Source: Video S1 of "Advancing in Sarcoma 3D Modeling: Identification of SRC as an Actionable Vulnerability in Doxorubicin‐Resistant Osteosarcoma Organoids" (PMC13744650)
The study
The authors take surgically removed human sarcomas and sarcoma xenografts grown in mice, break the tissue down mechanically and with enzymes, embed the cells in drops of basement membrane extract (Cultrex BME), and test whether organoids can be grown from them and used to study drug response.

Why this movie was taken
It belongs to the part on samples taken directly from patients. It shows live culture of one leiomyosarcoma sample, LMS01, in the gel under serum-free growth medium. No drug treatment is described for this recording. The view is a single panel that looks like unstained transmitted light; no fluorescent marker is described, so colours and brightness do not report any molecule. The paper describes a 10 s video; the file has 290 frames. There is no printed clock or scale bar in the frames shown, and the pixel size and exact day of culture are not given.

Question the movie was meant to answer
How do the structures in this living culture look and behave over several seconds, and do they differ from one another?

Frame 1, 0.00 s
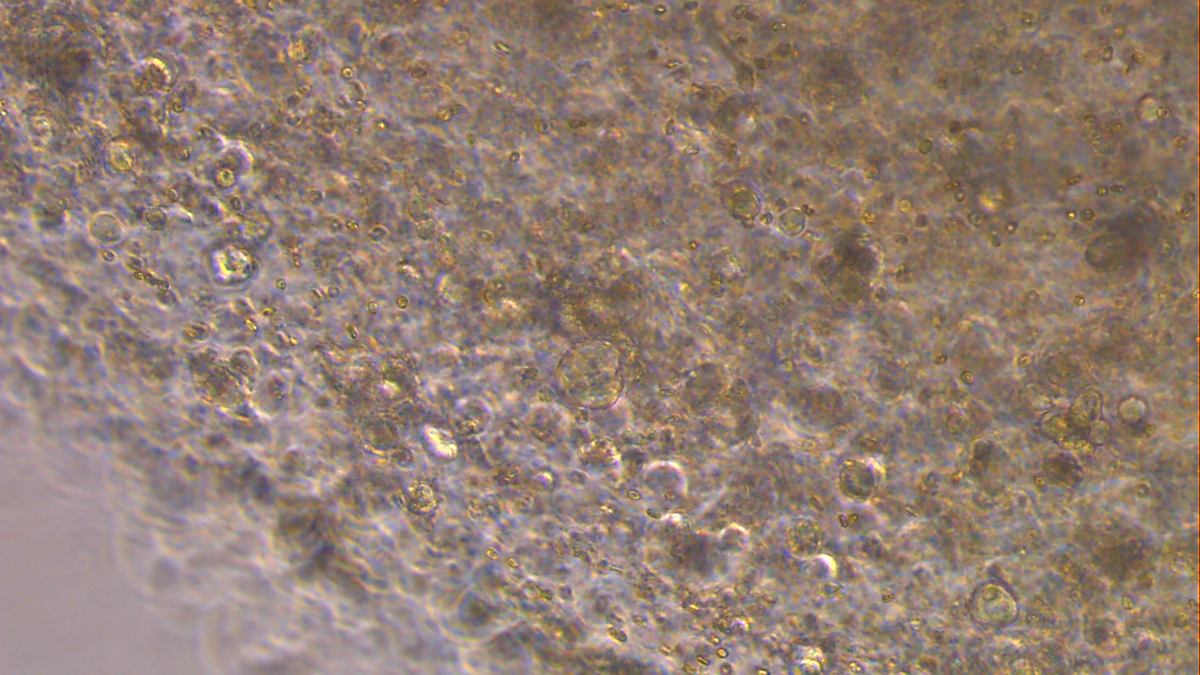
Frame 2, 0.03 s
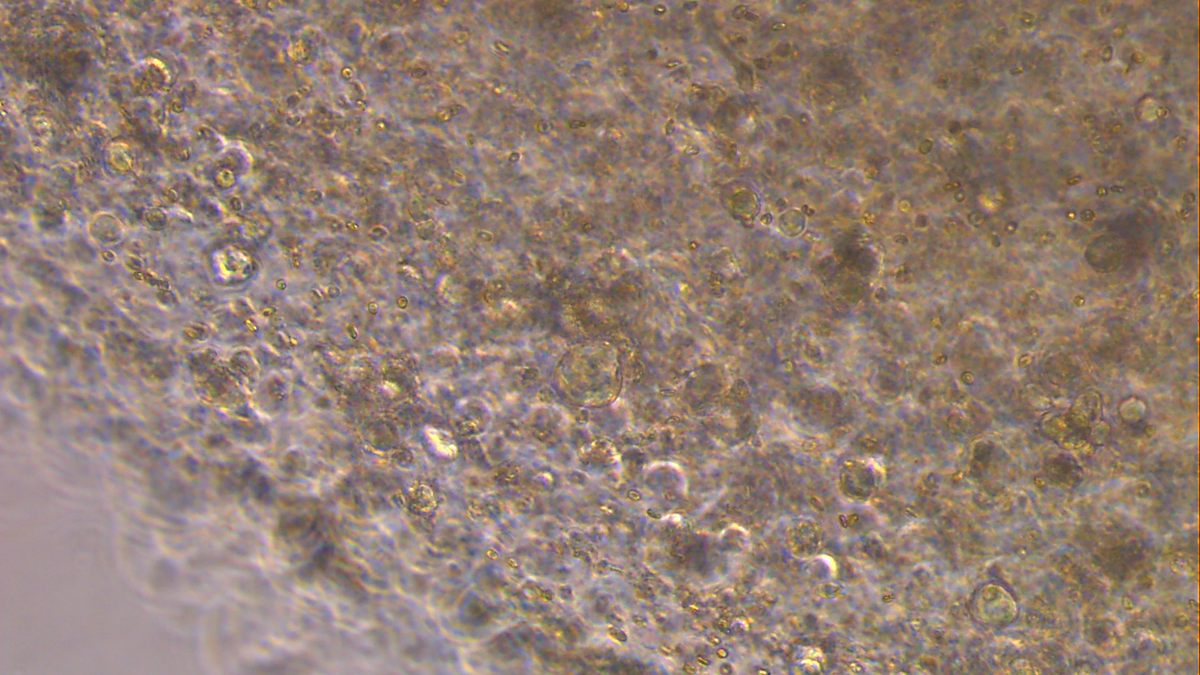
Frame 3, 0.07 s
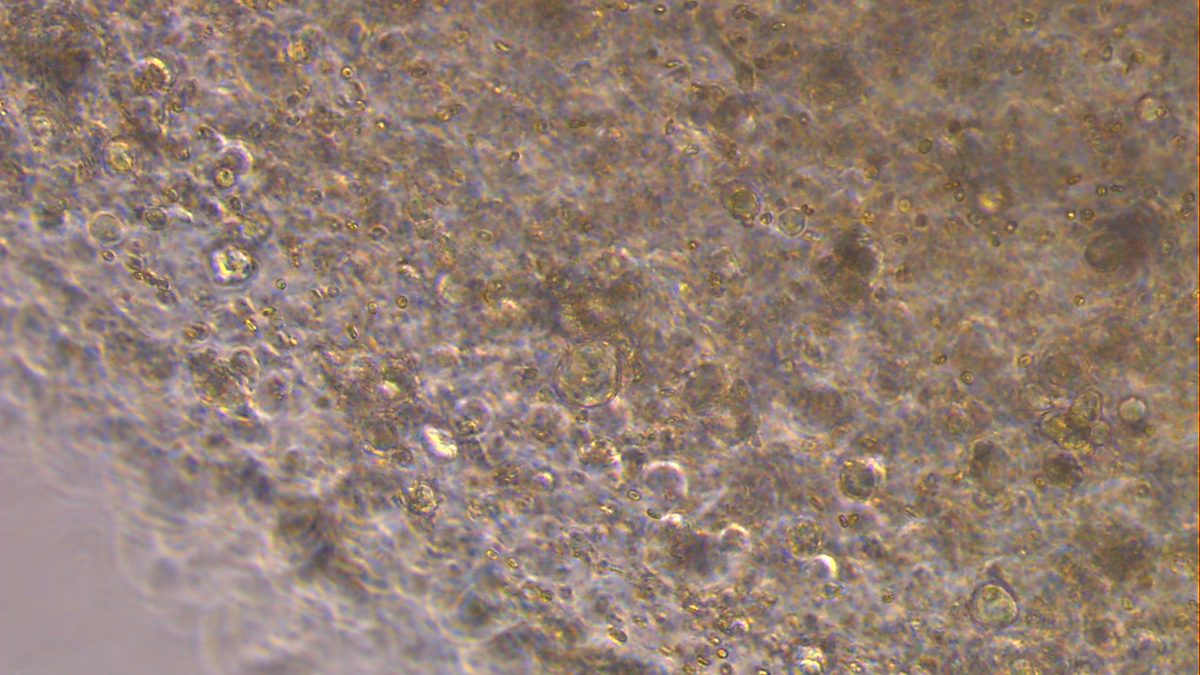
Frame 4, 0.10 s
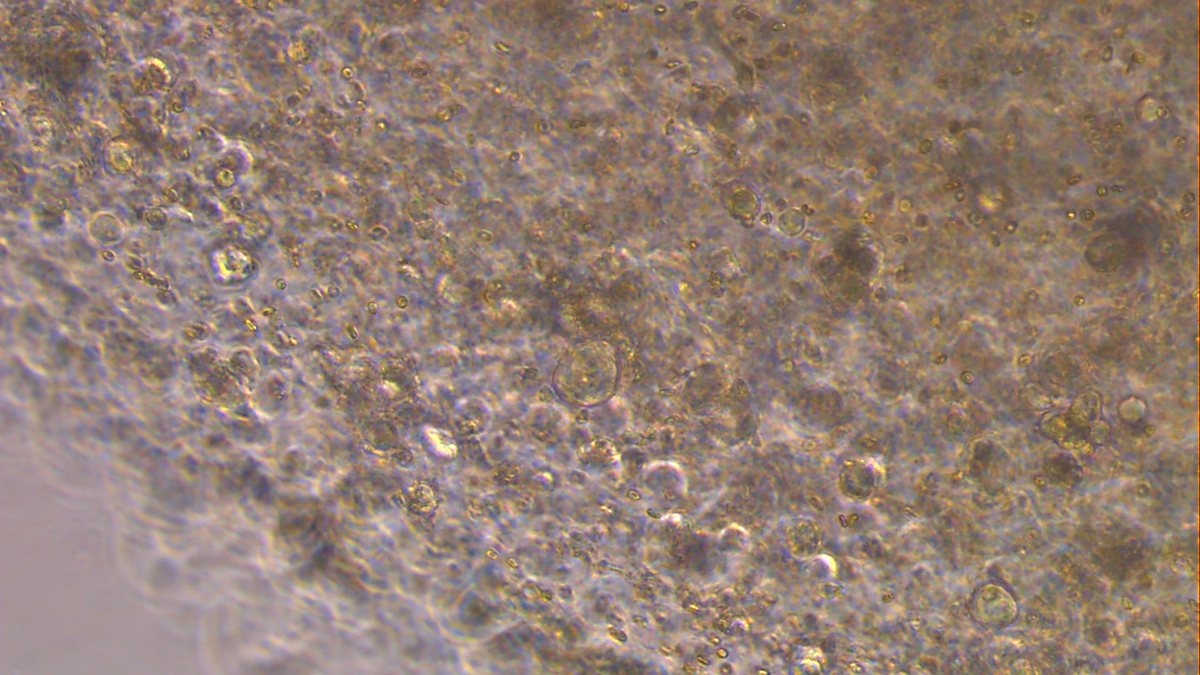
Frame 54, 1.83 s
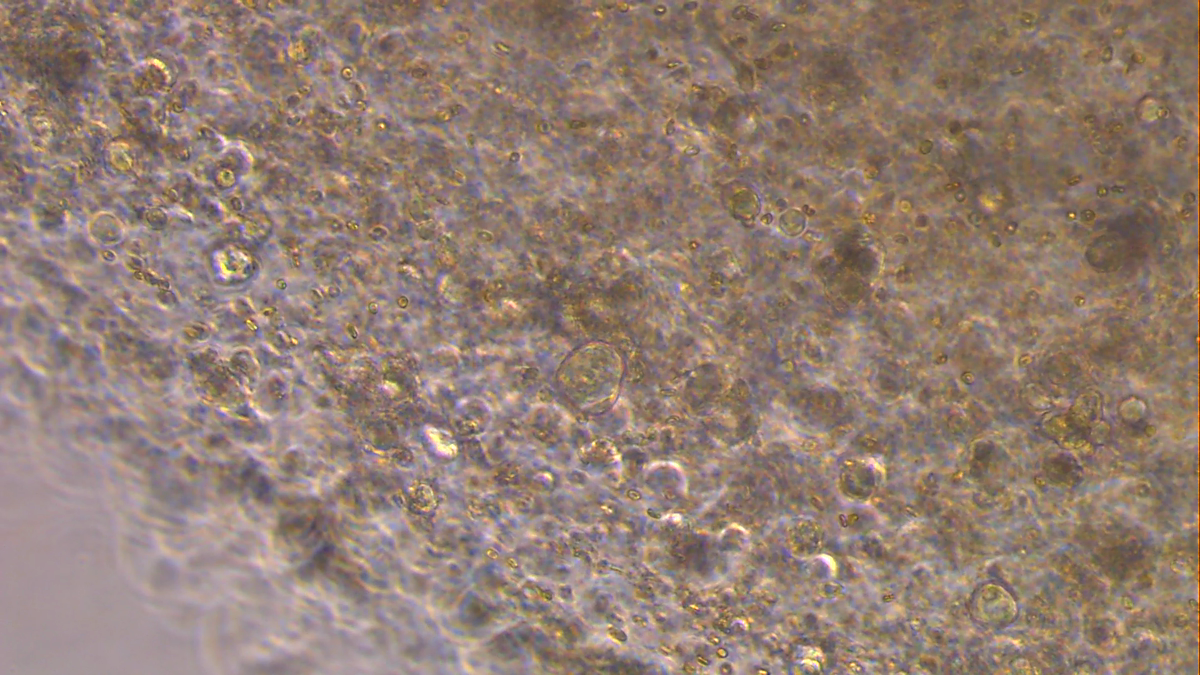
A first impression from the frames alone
One body spins continuously at about one turn per second in an otherwise still sarcoma gel. Frames: a bulge returns ten times, about every 0.98 s. Outline features pass round one way, the granule pattern recurs in the same order, and area changes by only a few percent. The kymograph shows the same lower-edge dip throughout, while lines above and below it stay straight. The many other round or granular bodies in the field show no comparable motion. Established knowledge: epithelial spheroids turned by crawling cells usually take far longer, on the order of an hour or more per turn, and smooth-muscle contraction is slow and would pulse rather than turn. Inference: at the equator the surface would move about three body diameters per second if the axis lay along the view, which calls for cilia or flagella rather than actin-based crawling. The background describes no motile structure, so this is the main unexplained event.

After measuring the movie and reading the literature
One "peristaltic" sarcoma organoid may really be spinning
In one film of a leiomyosarcoma gel culture, one round body repeats a motion every 0.98 s that its authors call peristaltic, but the pixels lean towards a lumpy ball turning about a tilted axis, without proving it.

One body in one movie is the whole sample. No granule was followed through a full turn, no cilia can be seen at 29 frames per second, and the test that an ideal tilted turning ball should pass, mirroring itself at half a period, failed inside the body. What follows is a preference, not a proof.

A gel drop seeded with leiomyosarcoma cells is packed with round bodies that look still. One granular body repeats its motion every 28.27 frames, or 0.978 s, for ten cycles. Among the 60 blocks of the field with the sharpest rhythm, 47 lie on or beside it and the other 13 show only 9.5 Hz flicker. The motion is real and local.

The first reader called it spinning. The paper reports the same event as peristaltic movement, in two organoids for at least 48 h.

Turning flat in the image plane is ruled out: granules would shift 13 degrees per frame, as a synthetic control shows, and they do not. What travels counter-clockwise is the outline. A bump shows at upper left, then at lower right half a period later, and fades between; area changes by a few percent.

Two simple models were compared. A fixed body deformed by the measured outline hardly changes at its centre, yet the movie loses similarity within two to three frames. A ball turning about an axis nearly in the image plane loses it about that fast, without sideways shift, because its parts pass through focus. That favours tilted rotation. Against it, similarity levels off at 0.66 at the centre and 0.40 farther out, well above the rotation model and below the wave model. Overlying cells or video compression could add a static layer, but this was not shown. Optical flow and patch tracking found no steady flow. A contraction wave that also moves material through focus was not modelled and keeps about one chance in four.

If the body does turn once per second, crawling is far too slow and outward motile cilia are the natural motor. Human airway spheroids spin by cilia, also inside hydrogel. Motor and cell type are untested here.

So the event is in the source paper, the mechanism is known elsewhere, and what is left as new is a probable mismatch between label and motion for this one body. I could read only the legend of Figure 1D, not the picture. Its stills, two seconds apart, catch about every second cycle and could not easily separate turning from contraction (inference). A cilia stain, an epithelial marker, a muscle-myosin blocker, or a film of the rim at 200 frames per second would settle it.

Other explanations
1. Contraction wave round a wall (authors' reading): about 0.25. For: smooth-muscle tumour; contractile smooth-muscle organoids exist (abstracts only); much of the interior stays fixed; no granule flow found. Against: fixed-texture wave model lacks the fast refresh; near-constant area; a sub-second cycle without pause is fast for smooth muscle (established knowledge). A wave that also moves material through focus was not modelled and is not excluded.
2. Contents swirled by inward cilia, or whole-body wobble without turning: about 0.08. For: partly static interior; most outline change is one-lobed, which includes shift of the whole body; outline mirror result fits a wobble. Against: the local bump travels and the interior pattern recurs for cycles.
3. Protist turning in a cavity: about 0.05, counted within 'rotation' but not within the cilia-on-human-spheroid reading. For: speed. Against: granular look similar to neighbours. Antibiotics used do not exclude it. Not tested.
4. Rotation by crawling: below 0.02 at real-time speed; far slower in known cases (abstract only). Needs strong acceleration of the movie, against the '10-s video'.
5. Drift, looped file or flicker: below 0.01; drift at most 0.7 px, similar but not identical cycles, narrow peaks elsewhere at 9.5 Hz.

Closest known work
NEAREST, opened: PMC12467051: airway ciliated organoids embedded in hydrogel make stable 3D rotation linked to ciliary beat. Same: rotation of a human spheroid inside gel. Differs: engineered airway tissue, cilia shown.
PMC5364668 (opened): healthy human nasal spheroids 'spin around [their] own axis' by ciliary movement. Same: spinning. Differs: nasal brushings, cilia shown.
LEFT AS NEW: only the probable case in a sarcoma-derived culture, and the doubt about the 'peristaltic' label.
Opened without a match on spinning: PMC9089294, PMC8647008.
Abstract openings only: PMC6514079, rotation of chicken gut organoids in Matrigel with migration of 10-20 um/h; PMC12373395, contractile chicken gut-muscle organoids, nearest precedent for the authors' reading, and PMC5931477, gut-muscle contraction in serum-free culture; PMC12686348, soft-tissue sarcoma organoids.
My searches (open-access titles and abstracts) found no spinning body in a sarcoma culture.

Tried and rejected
Optical flow on phase-averaged frames: about 0.1 px/frame tangential where in-plane turning gives 4-8; never validated on known motion, so not decisive, but not supportive. Patch cross-correlation: peaks at zero at short lags, no steady direction. In-plane rotation: rejected with positive control. First outline tracker jumped to an inner edge in several phase bins and was rebuilt. Mirror test: outline passes, interior and rim do not; an earlier version gave no output. One of five 'static' discs in a check (similarity 0.77-0.95) touches the moving rim and is not a clean control; the other four stay at 0.97-1.00. Search for a second mover: none among the top 60 blocks.

